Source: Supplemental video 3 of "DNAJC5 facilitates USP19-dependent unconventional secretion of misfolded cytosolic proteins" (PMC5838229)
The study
The authors use cultured mammalian cells to study how misfolded cytosolic proteins, including proteins linked to neurodegenerative disease, are released from cells, what part the deubiquitinase USP19 and the chaperone partners HSC70 and DNAJC5 have in this, and what becomes of such proteins outside the cell.

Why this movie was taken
It belongs to the tests of what happens when cells meet released protein. Medium was collected from 293T cells expressing EGFP-α-synuclein and transfected with Flag-DNAJC5, and concentrated 5-fold. COS7 cells expressing mCherry-Rab5 were kept in this medium for 2 h, then imaged live by confocal microscopy. Green is EGFP-α-synuclein, which comes from the medium and is not expressed by the filmed cell; magenta is mCherry-Rab5, an early endosome marker. Top left: green alone; top right: magenta alone; bottom left: merge; bottom right: empty. The printed clock runs from 0 to 260 s over 14 frames, about 20 s apart. Scale bars 5 µm.

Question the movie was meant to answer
Is there any green signal in the COS7 cell after this treatment, and if so, where is it relative to the Rab5 marker, and how do both behave over time?

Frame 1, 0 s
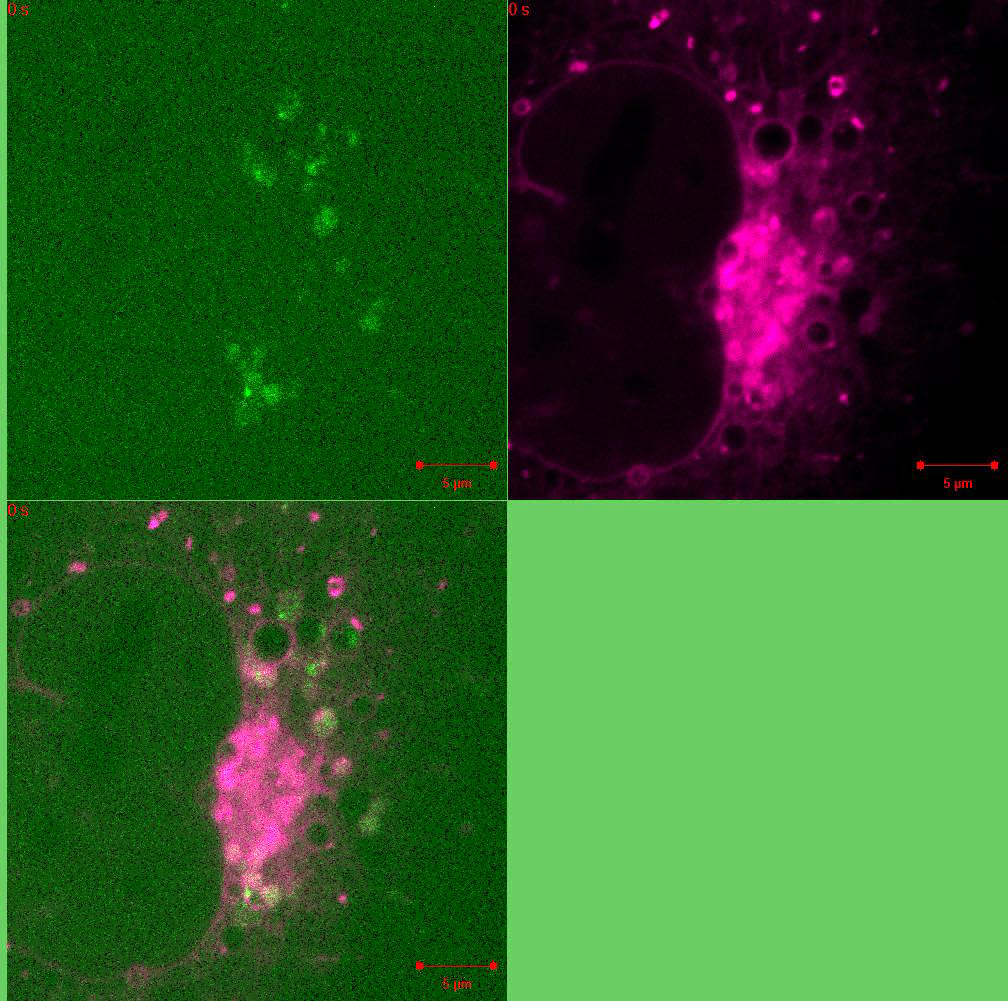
This COS7 cell is acting as a recipient: its only source of EGFP-α-synuclein is protein released by other cells into the medium. Cells normally internalise extracellular protein in vesicles that fuse into early endosomes. There Rab5-GTP on the cytosolic face recruits tethers and PI3-kinase, driving fusion before cargo is recycled or moves on, as Rab5 gives way to Rab7, toward lysosomes. In other recipient cells, added α-synuclein has been found with both early endosome and lysosome markers (PMC6345801). The movie asks whether it enters this route here and stays with Rab5 membranes.

After 2 h, the cell already holds signal in discrete bodies of roughly 1–2 µm or less beside the nucleus, with none above background in the nucleus or diffuse in the cytosol. This favours vesicle-enclosed cargo, although the signal is weak and lysosomal autofluorescence could contribute. mCherry-Rab5 packs into a cluster in the nuclear indentation, probably around the microtubule-organising centre, and rims vacuoles up to about 2.5 µm wide, perhaps enlarged by Rab5 overexpression.

The overlap is partial but real. A crescent cupped under the largest vacuole, bodies at the cluster's margins and three separate bodies outside it sit on Rab5-bearing structures; those three carry nearly twice the Rab5 of their surroundings. By contrast, compact spots at the edges of two small, Rab5-poor vacuoles show no such enrichment, and the cluster's core, the largest vacuole's lumen and the bright peripheral endosomes lack detectable α-synuclein. Cargo is therefore probably spread across endosomal stages, some past Rab5, but one frame cannot establish the order.

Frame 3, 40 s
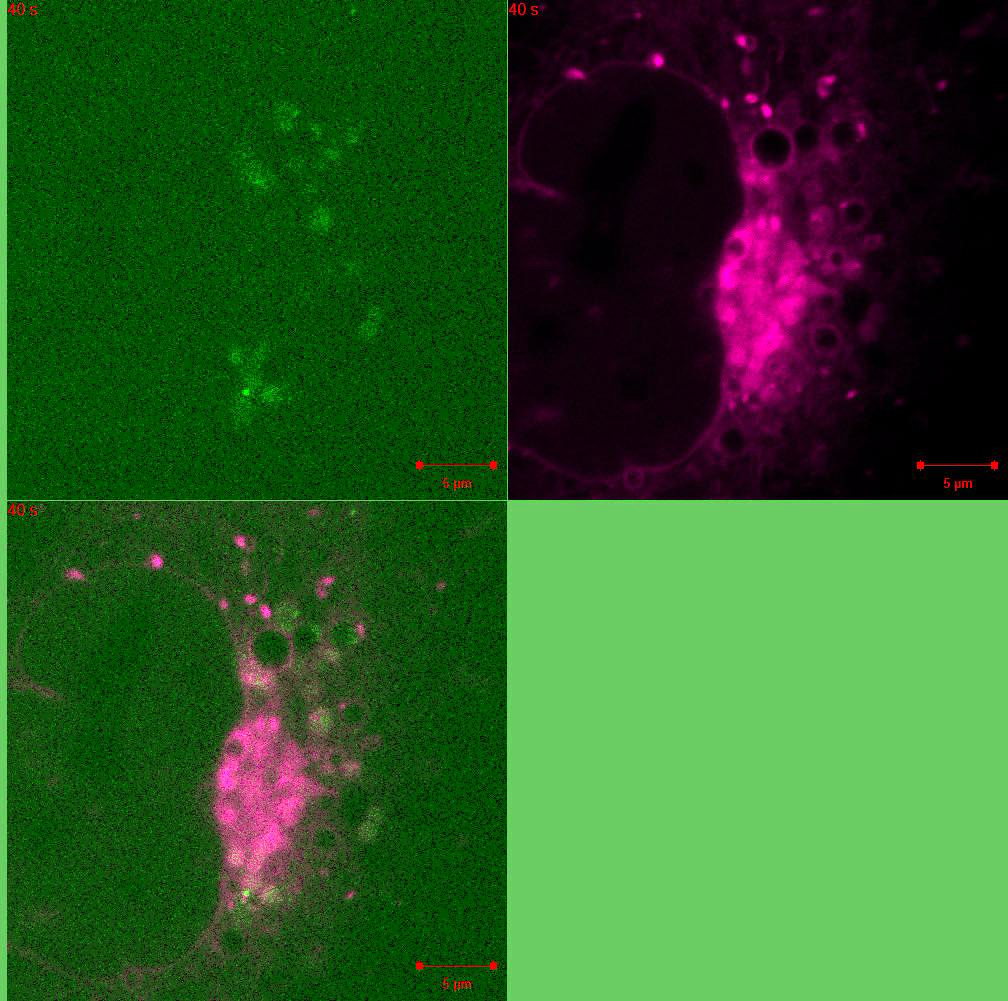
The endosomal system shows two speeds. Small, bright Rab5 endosomes around the nucleus and toward the periphery change position so much within 20 s that most cannot be matched between frames, which fits motor-driven runs along microtubules, although movement through the focal plane would look similar. The main α-synuclein bodies and the large Rab5-rimmed vacuoles shift by only about half a micron or less, as expected of bulky organelles held in a crowded perinuclear region.

The cargo largely keeps its partners. The bodies at the lower edge of the Rab5 cluster stay there, the crescent remains tucked under the largest vacuole in a Rab5-rich zone, and a body of about 1.7 µm just outside the cluster stays matched to a Rab5-bearing vesicle in every frame. A small α-synuclein spot also keeps to the edge of the Rab5-poor vacuole next to the largest one, about 0.8 µm from its centre. These shared positions strengthen the case for association over chance overlap. No body clearly gains or loses Rab5, so maturation is not visible yet.

The α-synuclein bodies dim unevenly: those outside the cluster lose a third to a half or more of their signal, while the compact spot and the bodies inside the cluster's lower margin lose little. Uniform photobleaching cannot explain that alone; focus probably contributes, and acid quenching of EGFP is possible. The small, faint bodies near the upper vacuoles shift or drop from view.

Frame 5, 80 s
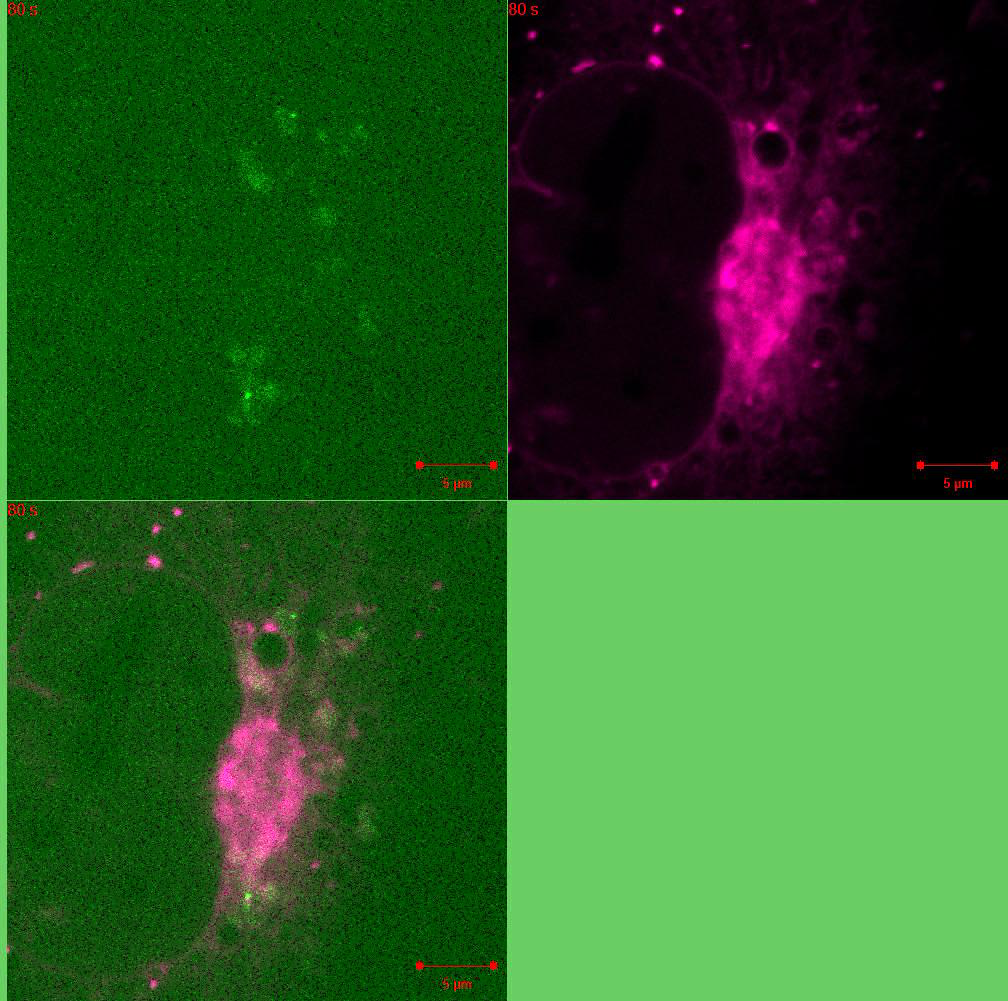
Small Rab5 endosomes are meeting larger vacuoles, as expected where Rab5 effectors tether membranes for fusion. Bright endosomes lay just above the largest vacuole at 40 s; by 60 s one is pressed against its rim, and it is still there at 80 s, so the contact outlasts a passing touch. A second lies beside a small vacuole along the nuclear edge, which appears to have moved about 1.5 µm. Because neither vacuole visibly grows, this shows contact, possibly docking, but not fusion. Mobility is more varied than the earlier split by size implied: one small endosome at the nuclear envelope has stayed put.

α-Synuclein remains in discrete bodies in the same perinuclear places. The body above the largest vacuole is uneven, and at 60 and 80 s a compact bright spot sits at its edge. A similar spot was present on its other side at 0 s but was not distinct at 20–40 s, so this is better read as concentrated cargo on the body turning in and out of focus than as a new arrival. The patchily Rab5-lined vacuole farther from the nucleus still has weak α-synuclein at its edge. The Rab5 signal has dimmed steadily across the whole cell since 0 s, so fainter rims mainly reflect photobleaching and do not demonstrate Rab5 release. No α-synuclein becomes visible in the cytosol.

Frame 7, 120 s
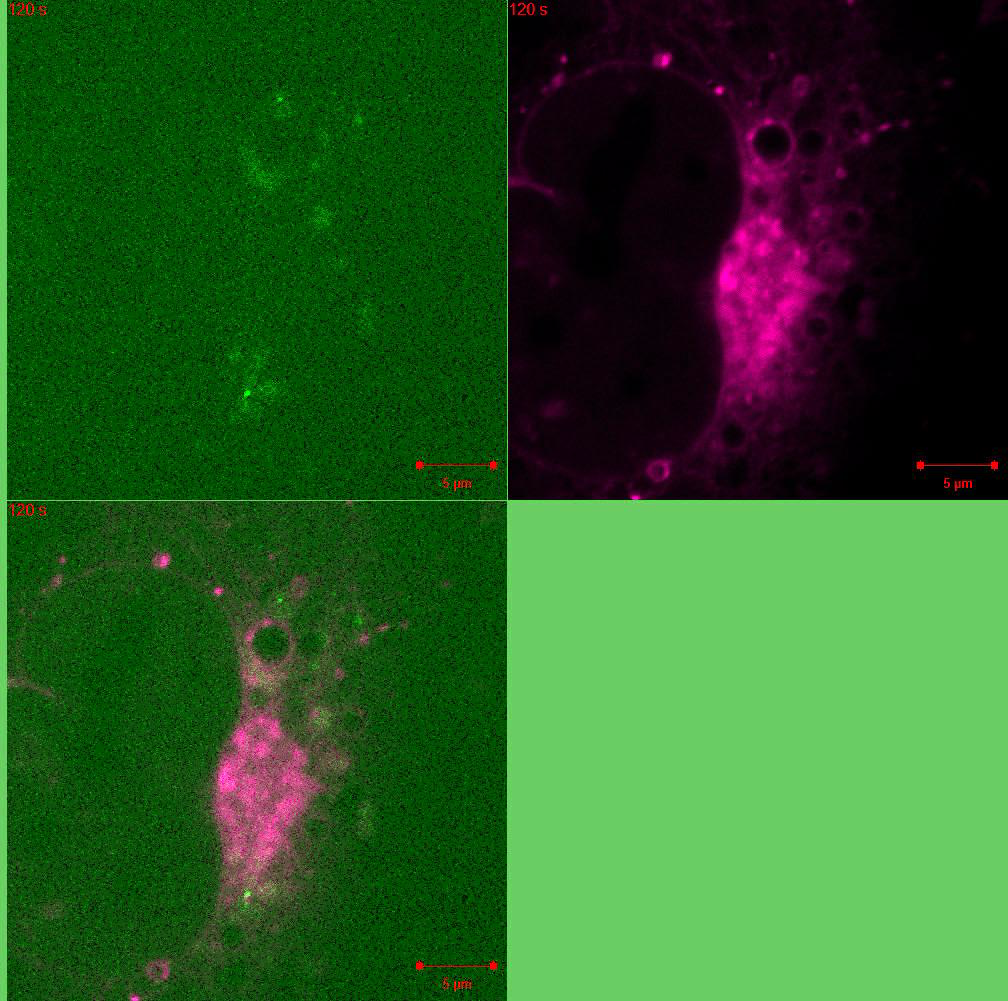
The recipient cell now gives better evidence that small Rab5 endosomes may exchange membrane with larger ones. At the lower nuclear edge, the endosome beside the small vacuole is pressed against its rim at 100 s; by 120 s the contact spot is gone and the roughly 1.5 µm vacuole has a brighter, more even Rab5 rim, about a third above its 80 s level although Rab5 elsewhere is dimming. That fits fusion, with Rab5 spreading through shared membrane. However, a bright endosome about 2.5 µm away could be the same one leaving, and refocusing could sharpen the rim. At the largest vacuole the attached endosome shrinks to a small point but is still on the rim at 120 s. The rest of that rim gains no Rab5, so slow transfer, bleaching and a change of depth all remain possible. Peripherally, Rab5 forms an aligned string about 3 µm long, probably a tubule or carriers sharing a microtubule.

The compact α-synuclein spot above the largest vacuole moves about 1 µm between 100 and 120 s, without obvious Rab5. It stays at the edge of its weaker body, so it could be a small carrier next to that body or dense cargo carried on it. Other α-synuclein bodies keep their places while dimming, and the largest vacuole's lumen remains free of detectable cargo.

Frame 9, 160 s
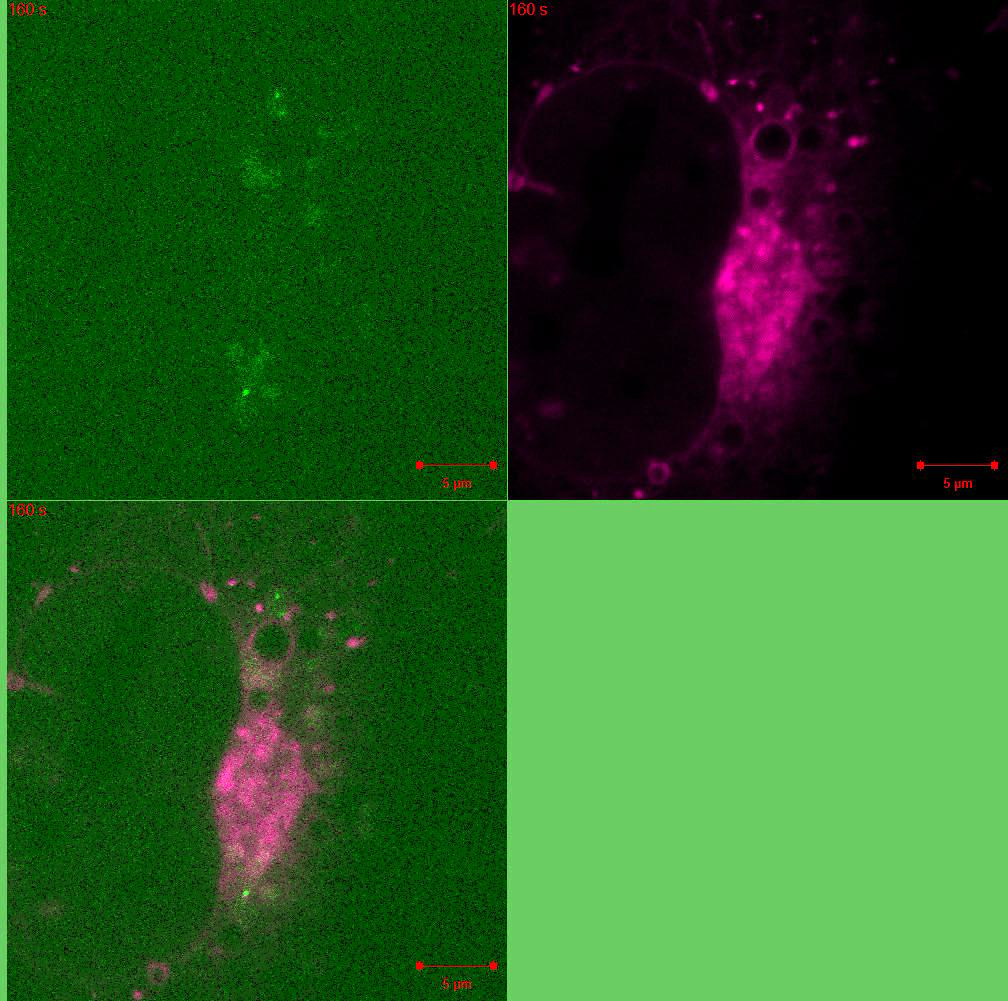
The Rab5 compartment is still being moved around while most of the α-synuclein stays in its perinuclear places. One bright endosome appears to travel along the nuclear envelope toward the largest vacuole, covering roughly 4 µm in two similar steps and ending elongated along its path. Its average of about 0.1 µm/s is below typical motor speed, so it probably alternates runs with pauses. The peripheral Rab5 string has broken up by 140 s, so it was transient: separate carriers or a short-lived tubule.

Several small Rab5 endosomes now gather around the vacuole, some within about 1–1.5 µm of the compact α-synuclein spot. That spot jitters rather than travels: it shifts about 0.6 µm and then 0.8 µm back, partly in step with the largest vacuole beneath it, for a net change of only about 0.3 µm. Such confined movement suggests a shared tether or surrounding. It shows no clear Rab5 coat, so proximity here is not yet delivery. At 160 s a second, weaker spot lies about 1 µm below it, near a Rab5 endosome. Other α-synuclein bodies keep their places. The outermost fades near background together with the Rab5 on it, which points to that part of the cell leaving focus.

The lower nuclear-edge vacuole keeps its size, but its rim is no brighter and an endosome is again seen nearby, leaving the suggested fusion unproven.

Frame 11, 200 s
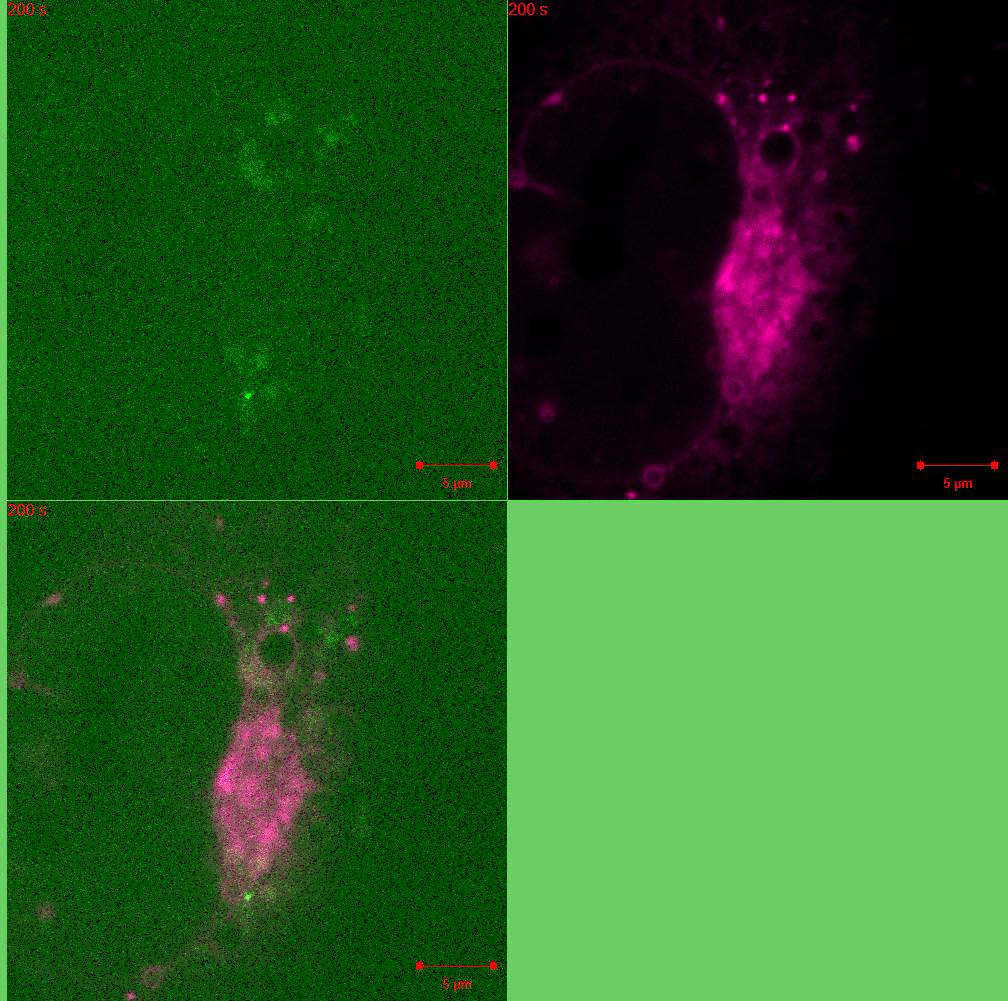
The recipient cell keeps its α-synuclein in vesicle-like bodies even as small structures come and go. The compact spot above the largest vacuole is still present at 180 s but indistinct by 200 s, leaving weak, diffuse signal about 1 µm across. It also became indistinct at 20–40 s before showing again, so a change of depth is the simplest reading, and no Rab5 coat marks its disappearance. At 180 s a compact spot becomes brighter just beyond the small vacuole next to the largest one, slightly farther out than the spot that had kept to that vacuole's edge. It may be the same cargo displaced or another body entering focus. A bright Rab5 endosome sits 1.5–1.8 µm from it. At the lower margin of the Rab5 cluster, another compact spot stays bright and nearly still while the bodies outside the cluster remain faint, probably densely packed cargo.

Next to that spot, a Rab5 ring about 1.3 µm wide becomes clear by 200 s. The spot lies just outside the rim, so this is proximity rather than filling. A similar ring stood in the same place at 0–60 s, so it has probably come back into focus.

The endosome moving along the nuclear envelope advances about 1 µm by 180 s, then stops, which supports run-and-pause transport. Another endosome sits on the rim of the largest vacuole, whose lumen still lacks α-synuclein; again there is contact without evident fusion.

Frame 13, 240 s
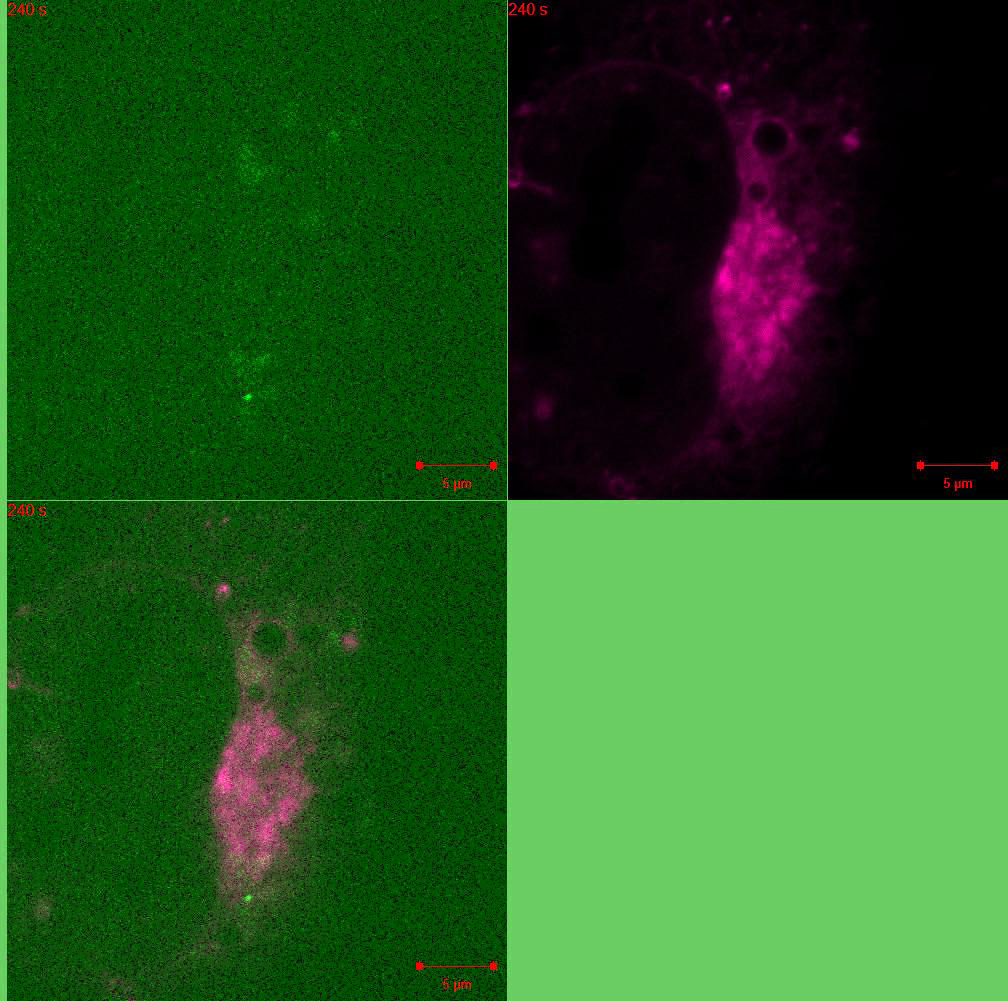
The compact α-synuclein spot above the largest vacuole comes and goes: a similar spot is back at 220 s and gone again by 240 s. Repeated loss and return in one place favours movement through the focal plane over merger or degradation.

A second cargo spot, just beyond the neighbouring small vacuole, stays visible throughout. The bright Rab5 endosome beside it comes closer, from about 1.5 to 1.1 µm between centres. They do not overlap, so this is an approach, not a delivery.

At the lower margin of the Rab5 cluster, the bright α-synuclein spot holds its place while the neighbouring Rab5 ring fades to nothing distinct by 240 s. That ring was also lost between 80 and 160 s and then returned, so its fading probably reflects focus and is no evidence that a cargo vesicle shed Rab5. The spot's persistence while bodies outside the cluster dim still suits densely packed cargo.

Large organelles also move. The largest vacuole shifts about 0.8 µm, and the lower vacuole appears to travel about 2.6 µm along the nuclear edge, two thirds of it after 220 s. Most small Rab5 endosomes around the largest vacuole leave view, but it does not visibly grow. Its lumen, and that of the smaller Rab5-rimmed vacuole beneath it, contain no detectable α-synuclein.

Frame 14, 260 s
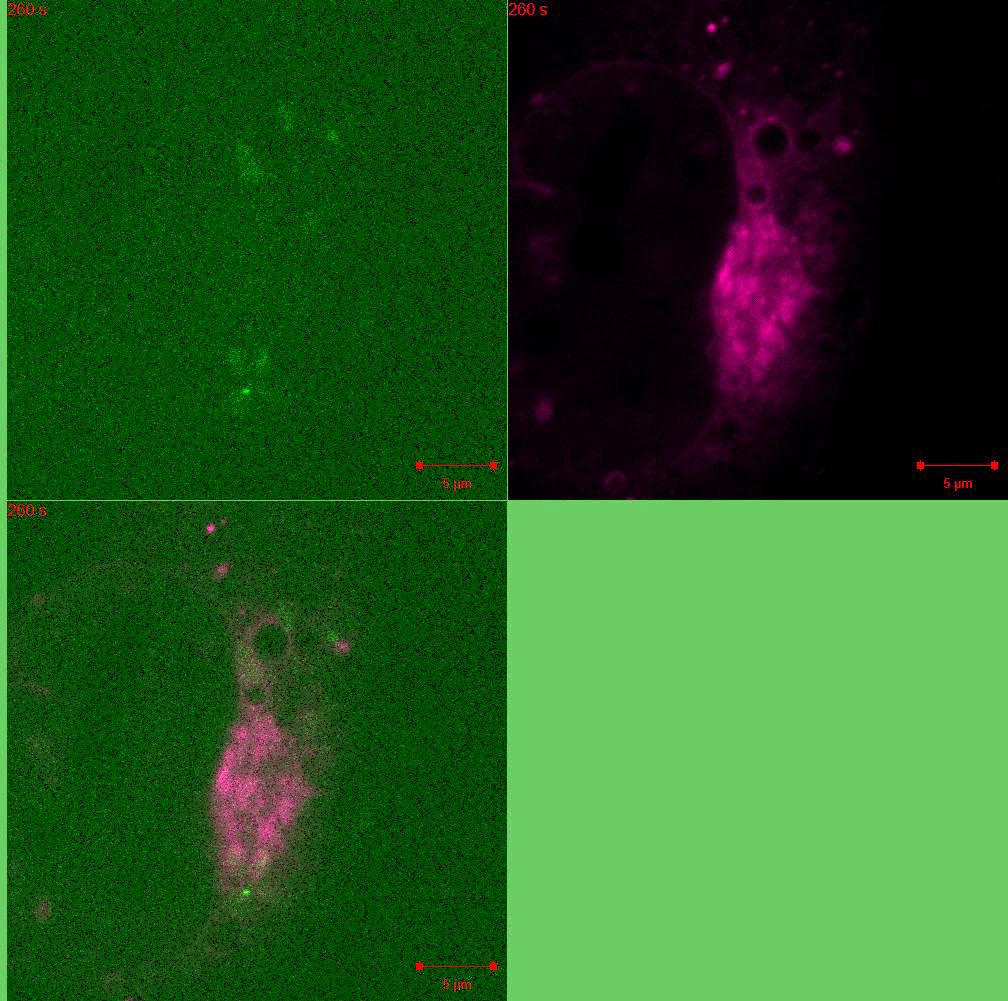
The recipient cell ends the recording with α-synuclein still in discrete perinuclear bodies beside, or partly overlapping, Rab5 membranes, and none visible in the cytosol. A few bodies are slightly clearer than at 240 s, including the one above the largest vacuole and two at the lower margin of the Rab5 cluster, which supports focus as one cause of earlier dimming. The outermost body of 0 s has not returned, and Rab5 signal over the nucleus has fallen by more than half since the start, so bleaching matters too.

A Rab5 ring just over 1 µm wide is again visible near the compact lower α-synuclein spot, about 0.7 µm from where the ring lay at 200–220 s. It may be the same vacuole displaced, or another. The spot itself has moved only about 0.4 µm and still lies outside the rim.

Small endosomes keep moving: one near the nuclear envelope shifts just over 1 µm. The bright Rab5 endosome beyond the small upper vacuole is now about 1 µm from the α-synuclein spot there, almost touching but not over it. Across the nucleus, the Rab5-lined infolding of the nuclear envelope no longer shows the ring that sat at its mouth, through detachment or movement out of view. Both large vacuoles remain empty of detectable cargo; neither delivery nor Rab5 loss was demonstrated in 260 s.

